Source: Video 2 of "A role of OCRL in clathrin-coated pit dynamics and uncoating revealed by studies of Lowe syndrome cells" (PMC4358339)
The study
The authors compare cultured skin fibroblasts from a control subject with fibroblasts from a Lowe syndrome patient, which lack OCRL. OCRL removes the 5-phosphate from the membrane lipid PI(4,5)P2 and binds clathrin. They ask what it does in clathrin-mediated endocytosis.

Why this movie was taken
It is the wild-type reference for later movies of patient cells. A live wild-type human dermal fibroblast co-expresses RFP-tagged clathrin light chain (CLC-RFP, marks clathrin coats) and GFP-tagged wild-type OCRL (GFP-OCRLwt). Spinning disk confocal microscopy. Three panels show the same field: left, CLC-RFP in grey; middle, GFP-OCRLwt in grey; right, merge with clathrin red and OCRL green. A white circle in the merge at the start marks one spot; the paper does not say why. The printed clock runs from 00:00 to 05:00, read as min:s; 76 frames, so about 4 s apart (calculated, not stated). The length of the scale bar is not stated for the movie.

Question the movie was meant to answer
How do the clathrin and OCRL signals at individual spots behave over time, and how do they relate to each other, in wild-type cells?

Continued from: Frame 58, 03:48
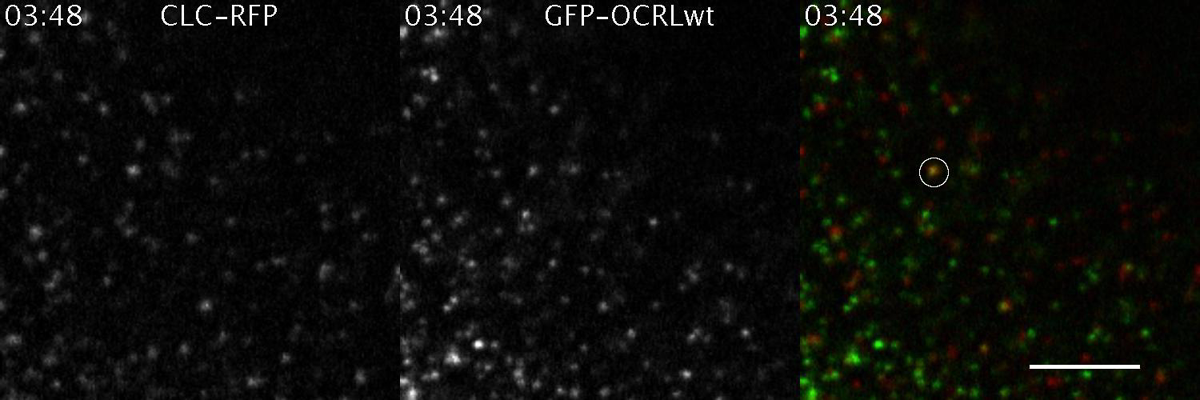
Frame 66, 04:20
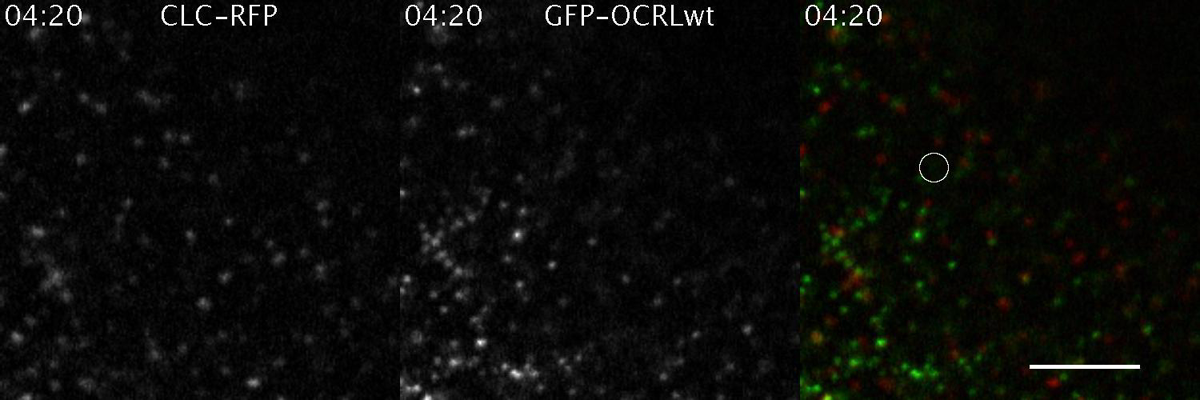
The third tracked coat has now completed the same hand-over as the first two, so the contact at 03:20 was probably early recruitment. Both signals weaken at 03:52, then by 04:00 clathrin is almost gone while OCRL remains through 04:12. OCRL is faint at 04:16 and absent at 04:20, about 45 s after its lasting return. The long-waiting coat was therefore not permanently stalled: all three sites lose clathrin only after OCRL arrives, and OCRL leaves last. Neighbouring coats keep their clathrin, so its loss is local. OCRL's final disappearance is less certain, because its spots also look sparser in thinner parts of the cell by 04:16–04:20, and focus could contribute.

A larger uncircled coat in the OCRL-rich region does not follow suit. OCRL gathers on it from 03:48–03:52 and shares its centre by 04:04, then mostly moves off by 04:12–04:16, while clathrin dims by about a third and stays. OCRL can therefore sit on a coat for some 20 s and leave most of the coat in place, as it would if one vesicle budded from a larger clathrin patch or an OCRL-bearing vesicle only docked there.

Around this coat the departing OCRL joins other spots in a branching chain by 04:20, probably vesicles gathered along cytoskeletal tracks, while the earlier clump stretches into a row and breaks up. A close pair merges briefly at 03:52 but is two again by 03:56, supporting reversible tethering over fusion.

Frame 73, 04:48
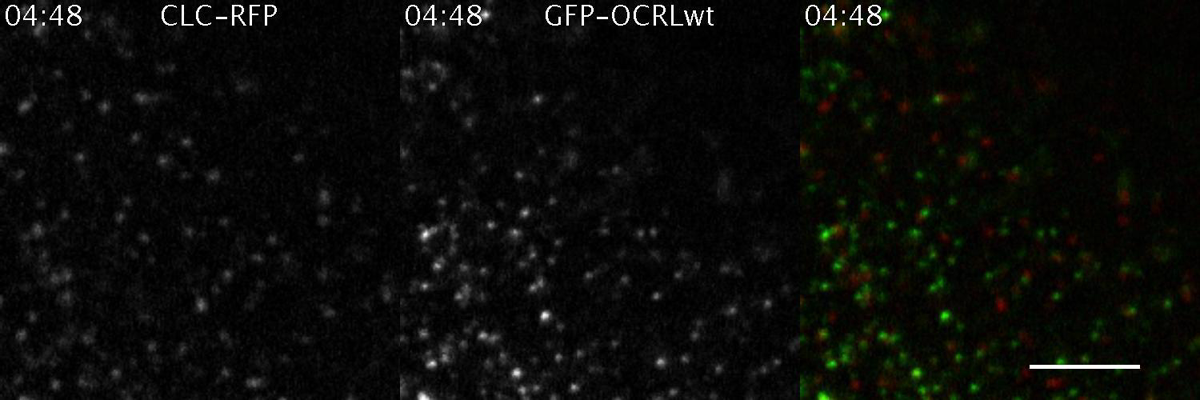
The third tracked site stays empty: neither distinct clathrin nor OCRL returns by 04:48. OCRL spots are again plentiful in the thinner part of the cell, so their sparseness around 04:20 was temporary, perhaps a focus change. Because the site remains dark after this recovery, loss of OCRL there is better supported, though the vesicle may have moved away rather than shed its enzyme.

An uncircled coat nearer the cell's thicker side may now be entering the shared phase. OCRL appears by 04:28 at one end of an elongated clathrin patch and persists to 04:48, while clathrin remains. The patch probably contains two neighbouring coats, so a docked vesicle is still possible until clathrin falls.

In the OCRL-rich region, the branching chain contracts into a cluster by 04:28, stretches into a row at 04:32, then forms one dominant spot by 04:44 with smaller spots still beside it. Such rapid regrouping again suits reversibly tethered vesicles, although some fusion could be hidden within the brightest spot.

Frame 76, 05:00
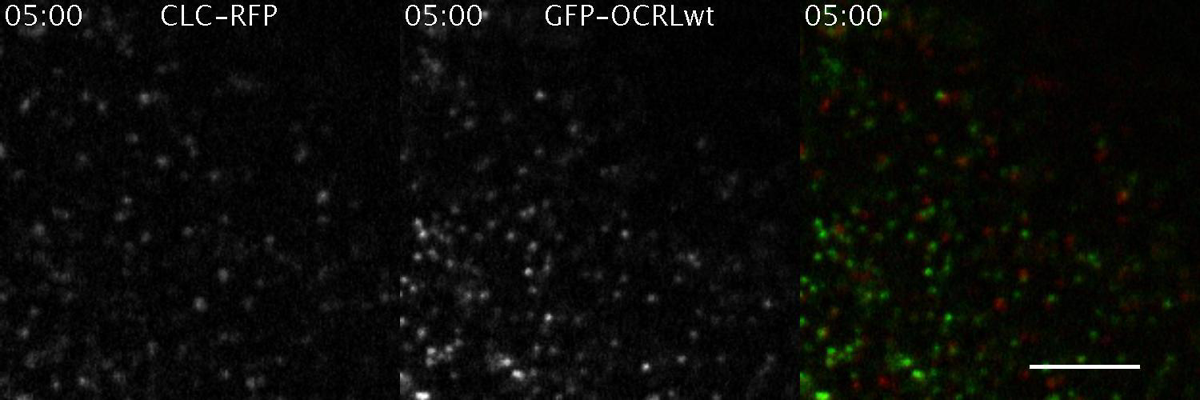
The uncircled coat pair nearer the thicker side does not finish a hand-over before the movie ends. OCRL is still at one end of the clathrin patch at 05:00, over 30 s after it appeared, yet clathrin has not fallen and looks slightly brighter. The earlier shared phases were shorter, so a docked vesicle or adjacent coats now seem at least as likely as recruitment.

In the OCRL-rich region, one cluster tightens by 04:56 and separates into two dimmer spots by 05:00. Another spot, bright at 04:56, is gone from its place 4 s later, while a bright neighbour stays put. Reversible tethering within a partly mobile vesicle pool still explains this best.

Across the movie, all three tracked sites share an order: clathrin alone for a variable time, then brief overlap, OCRL without clathrin, and loss of both. OCRL is thus well timed to consume PI(4,5)P2 around scission and uncoating, but only cells lacking OCRL can test whether uncoating needs it.

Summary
The fibroblast internalises membrane through clathrin-coated pits, and OCRL joins these sites late. At the first tracked site, clathrin is alone from 00:00 to 00:48 and spreads out at 00:40; OCRL arrives at 00:52, the clathrin peak has fallen to about a third by 01:04, and OCRL is gone by 01:24. The second coat, marked at 00:20, gains OCRL at 01:24, loses most clathrin by 01:40 and the rest by 01:52, and keeps OCRL until about 02:24. The third, marked at 01:16, meets OCRL at its edge at 03:20 and carries it centrally from 03:40; clathrin is almost gone by 04:00 and OCRL is absent by 04:20. Clathrin fades slowly across the whole field, as bleaching would cause, but these losses take seconds and neighbouring coats stay, so each is local.

OCRL is therefore placed to remove PI(4,5)P2 as the pit probably pinches off, helping adaptors detach while, from other work, Hsc70 and auxilin or GAK strip clathrin. In mouse fibroblasts OCRL1, like GAK, was recruited only after scission, with APPL1 following (PMC3062526). The lipid, scission and those proteins are not visible here. Throughout, many OCRL spots carry little clathrin and move or regroup, as early endocytic vesicles or endosomes would: only 58% of clear OCRL spots are still in place after 4 s, against 93% of clathrin spots.

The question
The movie answers the descriptive question clearly for the three tracked sites, and as a majority pattern for coats in general. Clathrin comes first, for a variable time; OCRL then shares the site for roughly 20–30 s, outlasts it and disappears. Uncircled coats do the same around 02:36, 03:04–03:16 and 03:12–03:28. Among 32 uncircled clathrin spots that lasted about 30 s or more and then vanished sharply, OCRL was found at 26 (81%) from 12 s before to 20 s after the loss, against about 24% at displaced positions; earlier in their lives the figure was 34%, close to the 27% expected by chance. At one sample every 4 s, sites without OCRL may be missed detections, abortive coats or movement out of focus. Nothing here shows that OCRL causes clathrin loss.

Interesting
1. OCRL outlasts clathrin by different times: about 10–20 s at the first and third sites, but about 30 s or more at the second, after its spot doubled and merged. Docking with another OCRL-bearing vesicle may prolong its stay. Confidence is moderate for the difference, low for the cause. Rab5 or APPL1 imaging with OCRL binding mutants would test it.

2. OCRL can come and go while clathrin stays. A coat group near the second site carried OCRL from about 00:56 to 01:32, and a larger coat from about 03:48 to 04:08; most or all of the clathrin remained. A clathrin patch also carried OCRL at one end for over 30 s to 05:00. One vesicle may bud from a larger coat that persists, as about half of scission events do in mouse fibroblasts (PMC3062526); docked neighbours are an alternative. Confidence is moderate for the observation, low for the cause. Faster TIRF with dynamin and auxilin markers would help.

3. OCRL spots in the OCRL-rich region repeatedly cluster and separate, for example around 02:00–02:36 and 04:20–05:00. This suggests reversible tethering, with moderate confidence; domains on one endosome could look similar. Super-resolution imaging, endosome markers and microtubule depolymerisation could distinguish these.

